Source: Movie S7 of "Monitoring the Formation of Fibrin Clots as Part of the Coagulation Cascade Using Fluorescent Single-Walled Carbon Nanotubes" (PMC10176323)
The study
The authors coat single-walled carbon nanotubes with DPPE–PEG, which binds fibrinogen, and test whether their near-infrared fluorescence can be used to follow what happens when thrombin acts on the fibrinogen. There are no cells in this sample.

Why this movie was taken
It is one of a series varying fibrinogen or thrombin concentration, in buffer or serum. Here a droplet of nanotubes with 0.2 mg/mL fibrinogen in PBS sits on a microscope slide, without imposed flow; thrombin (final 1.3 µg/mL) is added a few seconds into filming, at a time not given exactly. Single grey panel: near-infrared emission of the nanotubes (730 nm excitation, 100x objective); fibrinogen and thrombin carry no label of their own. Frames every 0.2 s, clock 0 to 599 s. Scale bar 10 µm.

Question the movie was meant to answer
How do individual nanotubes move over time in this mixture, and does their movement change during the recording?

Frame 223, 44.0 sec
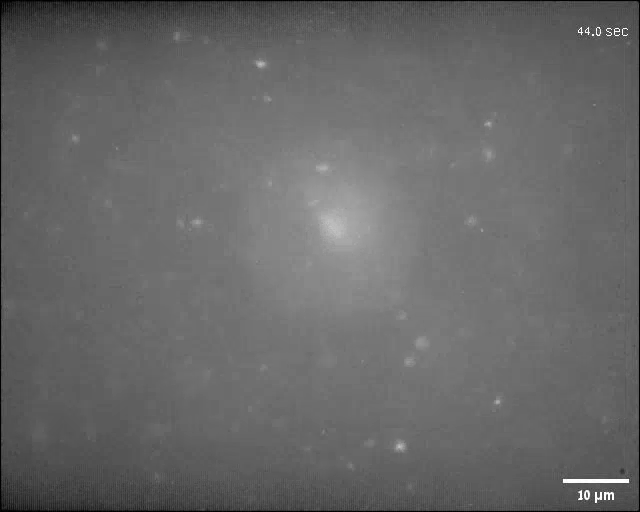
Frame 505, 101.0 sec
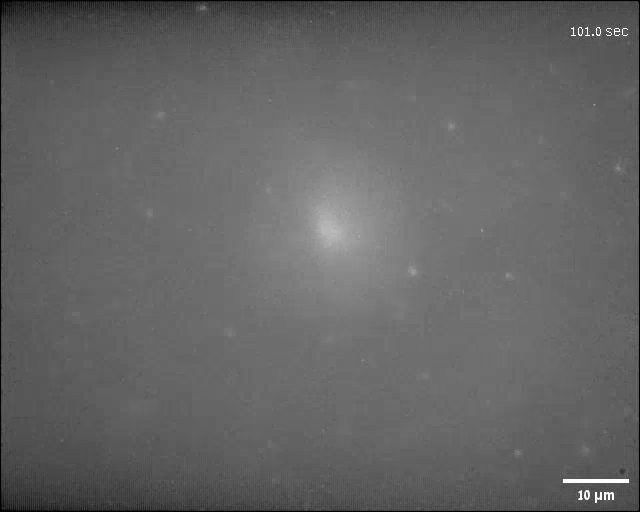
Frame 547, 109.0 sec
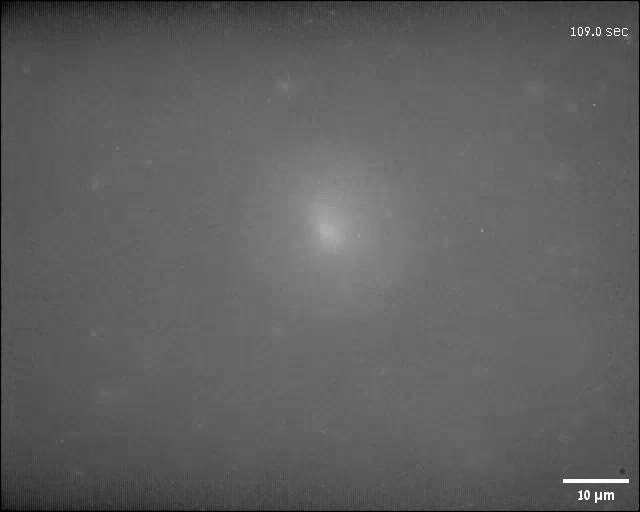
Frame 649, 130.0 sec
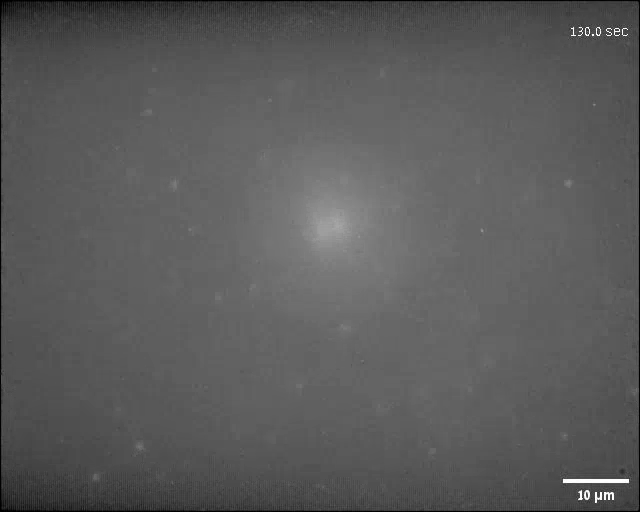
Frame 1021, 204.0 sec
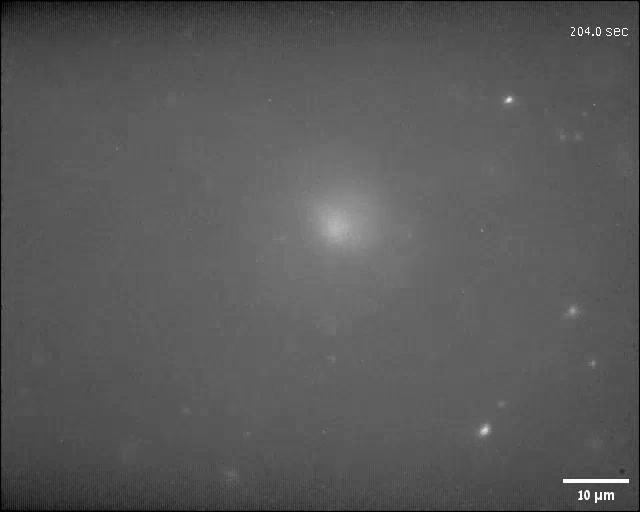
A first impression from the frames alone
Random motion falls gradually by about half while nothing is durably trapped. Seen (measured in the notes): the random one-second step goes from about 2 µm per axis in the first minute to about 1.2 µm by 4 min and 1 µm or less later, also for bright reporters taken alone. The notes state that two other recordings of the series do not slow and another slows almost to a stop. Inference: this mixture may sit in an intermediate regime where reporters become larger or the fluid thickens without a space-filling gel. Loss of short nanotubes from view or a focal plane nearer the glass are rivals.

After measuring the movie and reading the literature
Nanotube motion gradually slows without becoming trapped
In one film, after thrombin is added, drifting nanotubes take random steps that shrink to about half within ten minutes without being trapped, and a handful of small clusters seen mostly near the end still drift and turn freely.

What could not be tested comes first: there is no thrombin-free ten-minute film, no inert beads, no fibrin label, and one film per condition. The cause is therefore inferred.

The film shows nanotubes coated to bind fibrinogen in a droplet that receives thrombin at 23 s. The first reader's observation holds. A fit that links no spots gives random one-second steps of 2.4 and 1.9 µm per axis in the first minute and 1.06-1.25 µm in the last three. Comparing separate spots removes droplet drift and gives 1.83, 1.60, 1.28, 1.06, 0.98, 0.84 µm; chance links would give 2.3-3.0 µm. The fall persists in the ten brightest spots per frame and in isolated spots. Only the brightest class rises again at the end. Spots are not trapped: immobile spots elsewhere step 0.2-0.25 µm, and the liquid here still flows.

The sister films order as fibrin formation predicts. Of five opened, two barely slow (S3, S6), one slows alike and then freezes near 538 s (S4), and two become immobile within about a minute (S5 and the file taken as S12). A focus change may contribute to the S4 freeze. S6 loses as many visible spots without comparable slowing, so loss of nanotubes alone is a poor explanation.

What slows the spots? Nine cluster tracks lasted six seconds or more after 240 s, seven of them starting after 480 s; S6 had none. Eight of nine keep their shape, unlike six chance groups in S3. They diffuse at 0.07-0.44 µm2/s and turn 0.10-0.31 rad per second, well above four immobile clusters in S4 (0.00-0.03 and 0.02-0.04). Such rates suit objects of 1-2 µm radius in water, so the liquid is probably still thin. This favours larger reporters over thicker fluid. Close neighbours exceed chance only after 240 s, mainly in two half-minutes, although slowing begins earlier, so the early cause is open. A separate intermediate regime is not shown; S7 may be an earlier stage of S4.

The paper already plots the main result: Figure S5b, blue, where the slope about halves without reaching zero, with clots around nanotubes as the stated reason. It does not describe drifting clusters. My searches found no other nanotube tracking in forming fibrin.

Verdict: real, and the slowing is already in the source paper; the clusters are a modest addition.

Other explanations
1. The whole fluid thickens (about 15%). For: all brightness classes slow, and early slowing lacks visible clusters. Against: late clusters diffuse and turn at about water-like rates. A rise of up to about 2-fold, or thickening before clusters appear, is not excluded.
2. Selective loss of short, fast nanotubes (about 10% as main cause). For: detections fall from about 46 to 9-12 per frame. Against: S6 loses as many (67 to 9.5) without comparable slowing; the fall persists within brightness bins and in the brightest 10. Loss specific to S7 is not excluded.
3. Focus or glass proximity (about 5%). Against: steady spot width and gradual course; S3 and S6 droplets do not slow alike. Focal height is not recorded.
4. Linking, density or drift artefact (under 5%). Against: a linking-free fit and a drift-free estimate both fall; chance links give longer steps; S5 reads near zero.
5. Dilution and mixing at addition: fits the dimming near 25 s and perhaps the first drop in isolated-spot steps (also in S6), not the decline to 600 s.

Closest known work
Nearest opened: PMC10176323, the source paper (text, Methods, Figure 4, SI, Figure S5). Same: gradual slowing at this concentration, attributed to clots around nanotubes. Left as new: 9 late cluster tracks that drift and turn, and a rough estimate that the liquid stays thin.
PMC8580471 (opened, matching passages only): Brownian model from protofibrils to clots; no tracer or nanotube tracking.
PMC5228039 (search abstract, not opened): fibrin polymerisation with polyphosphate by confocal microscopy; no tracer diffusion.
PMC8260279 (search abstract, not opened): soluble fibrin and protofibril/fibrinogen clusters by AFM on surfaces, not tracked in liquid.
PMC6517517 (search abstract, not opened): multiple particle tracking through gelation of synthetic polymers; same kind of method, other material.
PMC3099577 (early fibrin assembly, cited in PMC8580471): could not be opened.

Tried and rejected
Amplitude 4-7 and 'compact' bins in the first minute gave unstable fits (10.65 and 12.48 µm in S7; 0.15 and 4.45 in S6) and were not used. The late rise in fits without drift correction (1.42, 1.40, 1.25 µm) mostly vanishes with relative steps, leaving 0.79 to 0.89 µm. Raw counts of cluster tracks are not specific: S3 gives 6 and late S4 gives 4. Shape stability separates 8 of 9 S7 tracks from S3's 6 (0.16-0.61 against 0.90-2.79 µm/s), and motion separates them from S4's immobile 4. Turning could not be measured in S3 groups or in one S7 track. The S4 freeze (frame-to-frame correlation about 0.3-0.4 rising to about 0.6 near 538 s) coincides with new spots entering view, so a focus or glass-contact change is not ruled out there. Full 5 Hz frames were not available.

